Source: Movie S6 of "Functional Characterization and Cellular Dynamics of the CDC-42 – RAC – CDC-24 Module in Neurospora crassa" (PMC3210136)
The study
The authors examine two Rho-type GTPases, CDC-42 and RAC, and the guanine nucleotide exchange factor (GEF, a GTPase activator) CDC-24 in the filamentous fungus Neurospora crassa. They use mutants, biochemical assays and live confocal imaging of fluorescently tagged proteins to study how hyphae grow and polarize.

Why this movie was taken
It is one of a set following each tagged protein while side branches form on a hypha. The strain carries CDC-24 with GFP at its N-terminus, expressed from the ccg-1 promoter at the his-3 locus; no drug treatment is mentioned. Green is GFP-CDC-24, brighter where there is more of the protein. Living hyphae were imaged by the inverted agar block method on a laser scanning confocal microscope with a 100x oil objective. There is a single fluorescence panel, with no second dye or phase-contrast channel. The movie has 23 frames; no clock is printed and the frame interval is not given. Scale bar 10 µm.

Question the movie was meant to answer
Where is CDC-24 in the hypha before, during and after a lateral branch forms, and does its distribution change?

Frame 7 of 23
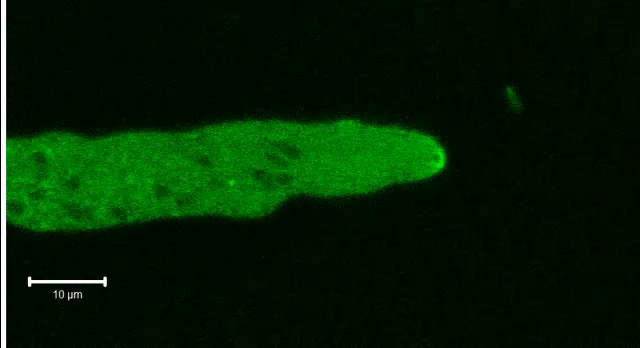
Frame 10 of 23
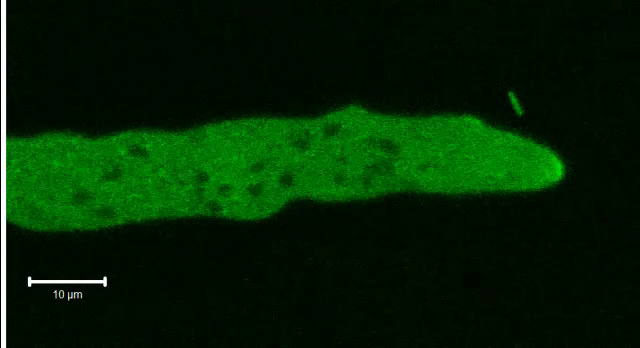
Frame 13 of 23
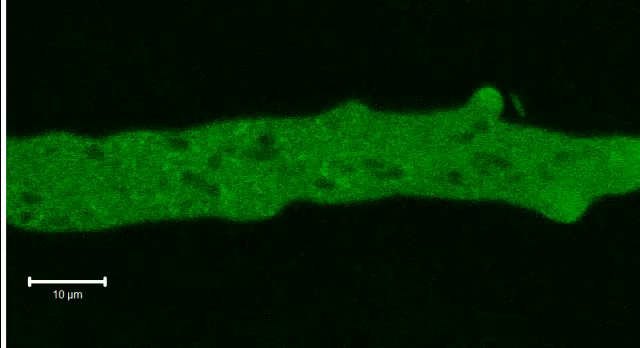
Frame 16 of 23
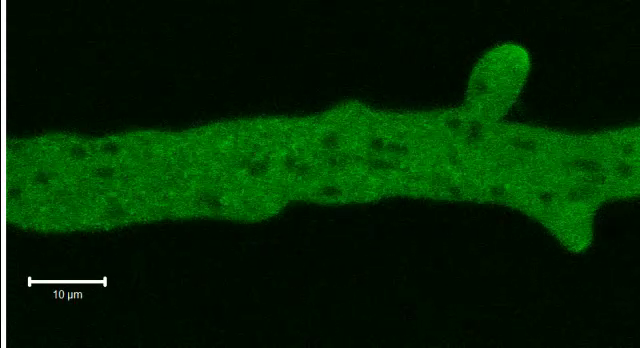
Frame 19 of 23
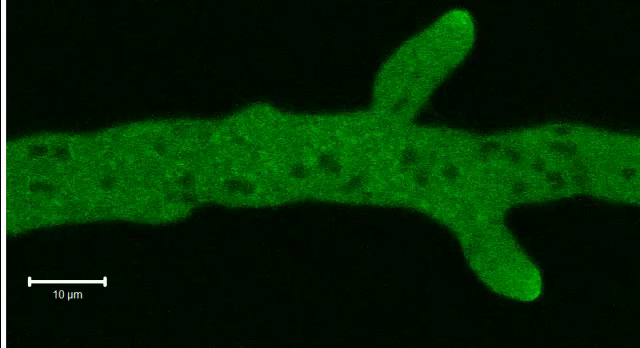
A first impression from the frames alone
Second branch idles, then speeds up around the time its CDC-24 cap appears; the first branch has no idle phase. Seen: the second outgrowth is visible by frame 12 and its tip advances only about 1-2 µm per frame to frame 15. It narrows to a small point in frames 15-16, then advances about 2 µm (15-16) and about 3 µm (16-17). The tip cap of GFP-CDC-24 is first clear in frame 17. The first branch grows about 2-2.5 µm per frame from frame 12 onward and is enriched from emergence. Inference: a broad, unfocused outgrowth may need to focus polarity before it grows fast. Acceleration and narrowing seem to start one step before the visible cap, so the cap may follow or reinforce focusing instead of triggering it. The notes give the cap timing but not this slow-to-fast switch or its order. It is one branch, with one frame separating the events.

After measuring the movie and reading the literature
Side branch stalls, re-sharpens, then speeds up
One new side branch on a fungal filament bulged out, stalled for about a minute, sharpened and then grew about three times faster, while the polarity activator CDC-24 built up at its tip at about the same time; two other CDC-24 branches did not show this link between CDC-24 and speed.

The evidence here is one branch sampled every 33 s. No test of cause, or of order below 33 s, could be run. A general link between CDC-24 and speed failed in 2 of 3 CDC-24 branches.

A new hyphal branch needs a site on a side wall, then a narrow growth zone that can be fed fast enough to extend. The first reader proposed that the second branch idles as a broad bulge, narrows, speeds up, and only then gains its cap.

In that branch the slow-to-fast switch is real. After registration, the tip moved 0.9 and 1.0 µm per frame between frames 13 and 15, then 2.1, 3.1 and later about 3 µm. Stamps in Figure 10C, which shows this same branch, imply 33 s per frame, so speed rose from about 1.8 to 5.4 µm/min. Area gain also rose and the tip edge stayed sharp.

Three details change. The branch did not start idle: it moved almost 2 µm between frames 12 and 13, then flattened and stalled. CDC-24 did not first appear in frame 17: it was 1.13 times shaft level at frame 13, 0.98-1.00 in the stall, 1.09 at 16 and 1.26 at 17, against 0.84-0.88 on flanks. And the first branch's lack of an idle phase rests on unusable frame 11; its first two steps averaged about 1.1 µm.

Narrowing in frame 15 precedes acceleration, but the tip was also fairly pointed at frame 13 just before stalling, and radius shows no clear lead over the series. CDC-24 and speed change in the same frame.

Elsewhere support is limited. One S4 branch (CDC-42) repeats slow bulge, narrowing and doubled speed, though its CDC-42 ratio dips slightly at the speed-up. S5 onset could not be measured. In S3, and in the first branch here, CDC-24 builds up with little speed change, favouring simple maturation as a strong rival.

The paper gives the late CDC-24 accumulation and, for germlings, links membrane association to growth rate; no passage read describes the stall or order. The nearest paper, on Aspergillus, shows vesicles and speed rising together in new branches and obstructed tips flattening as vesicles disperse.

I read this as one new example of known branch maturation. What is left as new, a stall and recovery after emergence, has a count of one CDC-24 branch in three.

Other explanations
1. CDC-24 accumulates as a branch lengthens or matures, and its coincidence with speed is incidental (about 35%). For: S6 branch 1 and S3, 2 of 3 CDC-24 branches, and the ratio rises in frames 19-22 after speed levels off. Against: the dip at frames 14-15, which is only about two to three SD of flank noise. This rival concerns the cap, not the stall itself.
2. Competition with the parent tip or first branch (about 8%). For: the stall overlaps first-branch outgrowth. Against: branch 1 keeps 1.9-2.7 µm/frame after branch 2 accelerates. The parent tip leaves the field, so not fully testable.
3. Out-of-plane growth or focus (about 5%). Against: sharp tip edge in frames 13-18. Not excluded without a z-stack.
4. Drift, threshold or irregular timing (about 2%). Against; Fig 10C stamps fit a constant 33 s.
5. Cap triggers acceleration: no lead seen, but a lead under 33 s cannot be excluded.
6. Cap follows focusing (the first reader's idea): radius leads by one frame in this single event; cap and speed change in the same frame. Cannot be decided.

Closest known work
NEAREST: PMC9882835 (opened), Aspergillus nidulans, n=7 branches. RAB11 vesicle patches fluctuate, stabilise and promote emergence; speed and vesicle level then rise together over 10-20 min. At obstacles the domain disperses as the tip slows, flattens and bulges, then reforms. Same: co-rise with speed; flattening with dispersal. Differs: species, vesicles instead of a GEF, no spontaneous stall after branch emergence in the passages read. LEFT AS NEW: one example of such a stall and recovery, with CDC-24, in Neurospora.

PMC12387980 (opened), Neurospora: branches speed up from 2.23 to 12.0 µm/min (n=17) when the endocytic cap becomes a collar and a Spitzenkörper appears. Differs: fimbrin, a different and larger switch, no GEF.

PMC3265482 (opened), Neurospora: formin BNI-1 marks the incipient branch; BUD-6 is detectable after Spitzenkörper staining; the main tip pauses at branch initiation. Differs: no stall of the branch itself in the passages read.

PMC12704382 (opened), Botrytis: rounder vesicle accumulation goes with faster growth (r=0.77, n=13). Differs: not branch emergence.

PMC8304394 (opened): Arp1 tip signal is lost in arrested hyphae and appears at a branch site before growth. Differs: dynactin marker.

PMC5133687 (opened): review; no match in the passages returned.

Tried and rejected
Focus artefact in frames 12-18: unlikely, tip edge sharp. Drift and threshold artefact: excluded. Constant area growth over a broad dome: rejected for S6, about 5 to 18 µm²/frame; in S4 geometry may contribute. One-frame lag of cap behind speed: not supported by changes. CDC-24 as a general speed readout: fails in S6 branch 1 and S3. Positive control: parent tip ratio 1.44-1.53 in frames 9, 10, 12, collapsing to 0.71 in defocused frame 11. The first drift fit was poorly constrained and replaced. Automatic steps discarded as off-target: S4 3→4 and S5 3→4; S5 steps after 7 have the branch tip near or past the image edge.

